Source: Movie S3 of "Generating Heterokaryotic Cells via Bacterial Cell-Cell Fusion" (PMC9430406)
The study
The authors work with L-forms, cells that live without a cell wall, of the actinobacterium Kitasatospora viridifaciens. They mix two marked strains, one with EGFP and apramycin resistance, the other with mCherry and hygromycin resistance, induce cell-cell fusion, and select on both antibiotics.

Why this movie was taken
It is part of the live imaging of individual cells from double-antibiotic-selected cultures. Cells were precultured for 3 days in liquid medium with both antibiotics, moved to fresh medium with both, settled by brief centrifugation in a 96-well plate and imaged at 30°C on an automated widefield microscope with a 63x dry objective. Three panels show the same field: left, bright-field; middle, EGFP (green, cytoplasmic); right, mCherry (red, cytoplasmic). The stated interval is 10 min, in runs of 16 h; this file has 42 frames, so it may be only part of a run. No clock or scale bar is visible in the frames supplied.

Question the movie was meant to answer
How do the shape of individual cells and their green and red signals behave over time under double selection?

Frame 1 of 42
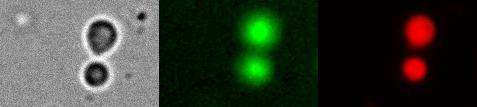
These are two L-form cells of *Kitasatospora viridifaciens*, each a cytoplasm bounded only by a membrane. Without a wall, membrane tension and osmotic balance set their shape, which is why the smaller cell is nearly round. In L-forms generally, proliferation does not need the FtsZ division machinery: membrane made in excess of volume lets the cell deform, bleb and pinch off progeny irregularly. The bare membrane also lets cells fuse, pooling cytoplasm and chromosomes.

Apramycin and hygromycin both block the ribosome, so a cell here should need both resistance genes to keep making protein. One parent supplied apramycin resistance with EGFP, the other hygromycin resistance with mCherry. The movie tests whether cells carrying both markers hold on to them as they grow and change shape.

Both cells already contain EGFP and mCherry throughout the cell body, as expected for fusion products or their descendants after three days of selection; the fusion itself happened before filming. The larger cell tapers to a point toward its neighbour, so its membrane is being drawn out there. The pair may be finishing a division, still joined by a thin neck, or merely adhering. Blur in the EGFP image hides whether cytoplasm is continuous between them, and one frame cannot separate these options.

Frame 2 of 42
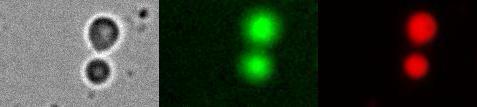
The two cells hold their arrangement over this nominal 10-min step, with no visible division or fusion. Their spacing and sizes are essentially unchanged, and the shared displacement with nearby debris is stage or fluid drift, not motility.

The informative part is what persists: the larger cell still tapers toward its neighbour. A free, fluid membrane under tension would normally round up far faster than this, so something probably holds the point in place. A thin membrane tether, adhesion to the smaller cell, or a stiffer patch of residual envelope material could each do so. The mCherry signal remains as two separate bodies with a dark gap between them, which argues against a wide cytoplasmic bridge but cannot exclude a narrow one.

Both cells retain EGFP and mCherry. That is expected over so short a time, since these proteins are generally stable, so it does not yet test whether both marker genes are being maintained.

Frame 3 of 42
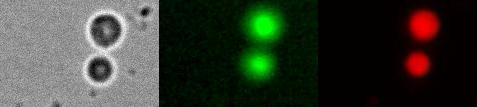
The larger cell is rounding up: the point it held toward its neighbour has shrunk by about half, and the rest of its outline, like its mCherry-filled cytoplasm, is now close to circular. Surface tension in a wall-less membrane favours this shape, so whatever held the point has probably begun to give way, perhaps a thin tether that is slipping or a local attachment that is releasing. A short blunt tip remains, so the release is not complete. A snapped tether in a fluid membrane would be expected to recoil fully within one interval, so a stiffer patch of envelope that yields slowly stays possible. A slight focus change, seen as brighter centres in both cells, may exaggerate the roundness.

The cells stay side by side with almost the same spacing, so weakening of the taper has not pushed them apart, and weak adhesion or an unresolved thread may still link them. They have not fused, and both still contain EGFP and mCherry.

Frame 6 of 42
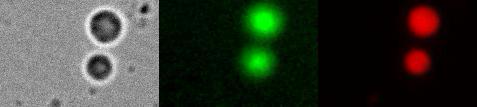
The larger cell finishes most of its rounding in the first of these nominal 10-min steps, then holds its shape for the remaining 20 min, so the loss of its taper is a lasting relaxation. It is not perfectly circular. A shallow corner, rising about 3-4% of the cell's diameter, remains on the side facing the neighbour, where the point had been. Surface tension has therefore won over nearly all of the membrane but not at this one place. A local stiff or dense patch of envelope, or a contact that still holds weakly, could each resist it there; overlap of the two bright halos might exaggerate so small a feature.

The centres of the two cells also move apart by about 5% of the larger cell's diameter, mostly in the first step, and then hold that distance. This fits release of a tether or contact that had been pulling them together, though a shift this small could also be passive drift on the well bottom. The mCherry bodies remain separate, with no sign of fusion.

Neither cell buds, blebs or clearly enlarges, so proliferation is not visible yet. Both keep EGFP and mCherry. The mCherry signal looks marginally weaker, which bleaching or focus could explain, so it is not evidence of marker loss.

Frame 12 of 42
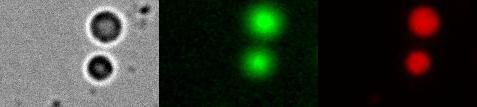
Both cells sit in a quiet, osmotically stable state over this nominal hour: neither measurably swells, shrinks, buds or fuses, and their spacing holds. A bare membrane would soon betray a water imbalance by swelling or lysis, so the steady diameters and retained EGFP and mCherry show that both membranes remain intact. They do not show that the cells are growing. The cells may be in a lag after transfer to fresh medium, slowed by the two antibiotics, or adding material too slowly to resolve.

The larger cell keeps its shallow corner toward the neighbour, and a small dark spot becomes visible in its rim there. The constant spacing weakens the idea of a tether still pulling on the pair, so the corner is probably a local property of this cell's envelope, such as dense material at the site of the former point.

The mCherry signal dims by roughly a tenth or less in both cells, and EGFP dims slightly too where its display is not saturated. Without visible enlargement, dilution by growth is a poor explanation, and because both cells and both proteins fade, bleaching or focus drift is likelier than marker loss. The darker bright-field rims also suggest a focus change.

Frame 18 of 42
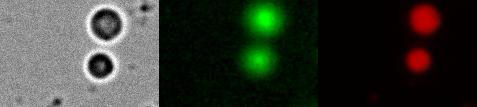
Both cells remain intact but show no visible proliferation through this further nominal hour. Their diameters and spacing are unchanged, with no bud, bleb or fusion. After nearly three nominal hours without measurable enlargement, a brief pause after transfer looks less sufficient as an explanation. Slow growth, a longer lag or partial inhibition by the antibiotics all remain possible. Staying nearly round also suggests that neither cell is accumulating much membrane beyond what its volume needs, the excess thought to drive L-form shape change and division. The larger cell's shallow corner toward its neighbour persists without growing, so it is not an emerging bud.

Both proteins fade together. mCherry falls by about a tenth in each cell, and EGFP falls by a similar amount in the smaller cell, beneath a frame-to-frame flicker that both cells share. A parallel loss cannot by itself separate bleaching from slow leakage, since a damaged membrane should release both similarly sized proteins. The steady diameters and strong bright-field contrast give leakage no support, so bleaching with little new synthesis is likelier. The smaller cell's weaker EGFP here combines this slow fade with the shared flicker and does not indicate marker loss.

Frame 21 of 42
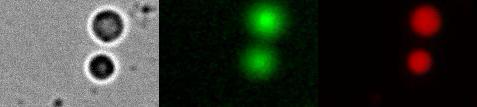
Both cells stay in the same quiet state over this nominal half hour: each keeps its diameter, with no bud, bleb or fusion, so any growth is still too slow to resolve. The smaller cell is round and the larger nearly so, still with its shallow corner on the side facing the neighbour. Their intact shapes show that the membranes are still holding osmotic balance, but not whether the antibiotics are restraining growth.

The smaller cell's EGFP brightens and then weakens again within three nominal 10-min steps, while its mCherry barely changes. The larger cell's EGFP moves in the same direction at each step. Synthesis or breakdown of a stable protein would be unlikely to swing both ways so quickly, and leakage could not reverse, so focus or exposure variation is the likelier cause. In the last step the smaller cell's EGFP drops further than its neighbour's, but its mCherry does not drop with it, so this is not a leak of cytoplasm and probably reflects focus. Both cells still contain both proteins, but without growth or division to dilute the existing stock, their persistence says little about whether both marker genes are still present and expressed.

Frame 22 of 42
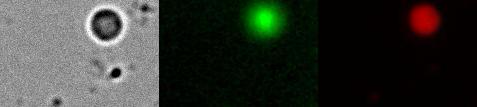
The smaller cell has lysed. Within one nominal 10-min step its round body is gone, and EGFP and mCherry disappear together, leaving a compact dark remnant and faint fragments near its former position. Losing both cytoplasmic proteins at once, with at most a trace of mCherry at the remnant, fits membrane rupture and release of the contents into the medium. Bleaching or loss of one marker gene would not remove the cell body.

Fusion is unlikely: the larger cell should have widened by roughly 15% after absorbing this neighbour, yet its diameter and signals are unchanged. Drifting away is possible, but would not readily explain the remnant.

The cell showed no visible swelling beforehand, so rupture was abrupt at this sampling. Without a wall, even a small membrane failure can be fatal; osmotic stress, antibiotic damage, phototoxicity or phage could each have caused it. The larger cell's survival argues against a uniformly lethal change in the medium. Earlier steadiness therefore showed intactness, not lasting viability.

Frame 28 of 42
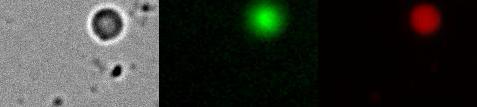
The larger cell survives its neighbour's lysis for a further nominal hour, keeping its diameter and both cytoplasmic proteins. Whatever ruptured the smaller cell has therefore not visibly spread. This weakens a sudden medium-wide osmotic shock further, but slower antibiotic or light damage remains possible, as does phage, whose next round of lysis could take longer than this.

The survivor is nearly round but still carries its shallow corner, with a dark spot in the rim, now turned slightly from its earlier position. With the neighbour gone, neither a tether to it nor adhesion to its body can be holding this corner. That favours a local feature of the survivor's own envelope, perhaps dense or stiffer residual material, which may also have anchored the earlier taper; attachment to the well bottom remains possible.

The remnant stays just beside the place the smaller cell occupied, compact and dark. It soon becomes slightly elongated, probably by settling or turning, and then holds that shape. It regains no EGFP and almost no mCherry, so no sizeable part of the cell resealed around its cytoplasm. The remnant is probably collapsed membrane and dense cell material.

The survivor still shows no measurable growth or division. Its mCherry falls by about a tenth and its EGFP by less, though a bright EGFP display near saturation hides part of any loss. Bleaching with little new synthesis remains sufficient.

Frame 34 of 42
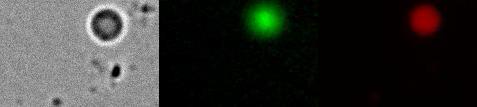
The surviving L-form spends another nominal hour intact but without visible proliferation. It keeps its diameter and nearly round outline, with the same shallow corner, and forms no bud or bleb. It has now outlasted its neighbour's lysis by about two nominal hours, so an immediate shared cause of rupture looks still less likely, though slow or cell-specific damage remains possible.

EGFP and mCherry still fill the survivor, and both now fade visibly, by roughly a tenth each. In a cell of constant volume, growth is not diluting the proteins, so new mature protein is probably not fully replacing what is bleached or degraded. That would fit low protein synthesis, whether from dormancy or partial antibiotic inhibition. A slow leak could also lower both together, but the stable size gives it no support, and focus drift could contribute. The signals therefore show retained protein, not active expression of both markers.

The lysed cell's remnant stays compact, dark and without detectable EGFP, with no sign of resealing or regrowth.

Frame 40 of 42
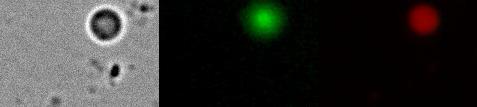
The surviving L-form still holds its membrane and osmotic balance over this nominal hour, keeping the same diameter and nearly round outline without budding or blebbing. It has now outlived its neighbour by about three nominal hours without visible growth, so it may be dormant or inhibited rather than merely slow to start, but survival alone cannot tell these apart. The corner in its outline is shallower but still detectable, so tension may be slowly smoothing the last of it, although a small focus change could do the same.

The joint fading continues, with EGFP falling by about 13% and mCherry by about 9%, and EGFP dims evenly from the centre to the margin of the cell. A falling background may account for a little of the EGFP loss. A slow leak remains possible, but the stable size and unchanged bright-field contrast give it no support. Bleaching with little new synthesis is probably sufficient. Joint fading gives no sign of selective marker loss.

The lysed neighbour's remnant stays inert, with no regrowth.

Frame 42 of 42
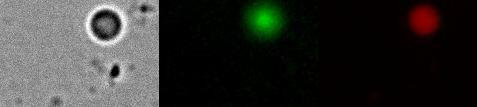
The surviving L-form does not visibly change over these last nominal 20 min. It stays nearly round at the same diameter, with a trace of its old corner, forms no bud or bleb, and keeps EGFP and mCherry throughout the cell. Any change in either signal is close to frame-to-frame flicker, so this short interval cannot separate slow leakage from bleaching with little new synthesis. The lysed neighbour's remnant stays inert.

Across nearly seven nominal hours, this field shows one cell losing its taper and surviving, one cell lysing, and no visible proliferation. The survivor's mCherry has fallen by nearly half and its EGFP by at least a third, so both proteins persist but neither is being visibly replenished. Both cells carried both proteins while intact, and neither visibly lost just one marker. That fits fusion products or their descendants persisting under double selection. Without growth or division, however, persistence of these proteins does not show that both marker genes are still present, expressed or passed to progeny. The survivor could be dormant, or held back by the antibiotics or accumulated damage; regrowth after filming would be needed to show that it is viable.

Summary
These *Kitasatospora viridifaciens* L-forms have no wall, so membrane tension and osmotic balance set their shape. In L-forms generally, excess membrane drives irregular division, and bare membranes can fuse. Two cells began the movie with EGFP and mCherry throughout their cytoplasm, as expected for fusion products or their descendants; no fusion was filmed.

The larger cell first tapered toward its neighbour. Its point had shrunk by about half at about 20 min (frame 3, nominal times) and most of the rest was gone by about 30 min (frame 4), leaving a shallow corner that was still faintly present at the end. Both cells then stayed intact, without measurable growth, until about 3 h 20 min (frame 21). By about 3 h 30 min (frame 22) the smaller cell had lysed: its body, EGFP and mCherry vanished together, leaving a compact remnant.

The larger cell survived to about 6 h 50 min (frame 42) without visible budding, division or enlargement. Its mCherry fell steadily by nearly half and its EGFP by at least a third, probably through bleaching with little new synthesis.

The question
The movie answers this partly. Shape is clear for these two cells: one lost its taper and stayed nearly round (frames 1–6 and after), and one remained round until it lysed abruptly (frames 21–22). Both cells carried both proteins while intact, and the survivor still did in frame 42. Both signals faded substantially and together, and neither marker was selectively lost. EGFP saturation hides part of its early decline.

The movie cannot show whether both genes were maintained, expressed or inherited. Neither cell grew or divided, and stable proteins can outlast synthesis. Bleaching and focus drift limit intensity readings, and two cells cannot represent the population.

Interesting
1. The larger cell's taper relaxed over about two intervals, and a shallow corner with a dark spot in the rim stayed on that side even after the neighbour lysed. A tether to the neighbour may have shaped the first point but cannot explain the later corner. A local dense or stiff patch of envelope could explain both. The corner is small but repeatable; its cause is not known. Faster imaging with a membrane dye, and a stain for residual wall material, would test this.

2. The smaller cell lysed without visible swelling while its neighbour survived. Lysis is very likely; the cause could be local membrane weakness, antibiotic or light damage, or phage. Unilluminated and antibiotic-free controls, a membrane-permeability dye and phage assays would help separate these. Staining the remnant for DNA and lipid would show what it contains.

3. The survivor did not visibly grow for nearly 7 h while both proteins faded. In the paper's other two movies, irregular, lobed cells carrying both signals bleb and multiply, while several round cells beside them stay round. A round, quiet cell may therefore be a common state, though conditions there may differ. Whether it is dormant or inhibited is open, and my confidence is low. Longer imaging, bleaching both proteins and measuring recovery, and washing out the antibiotics to test regrowth would distinguish these.

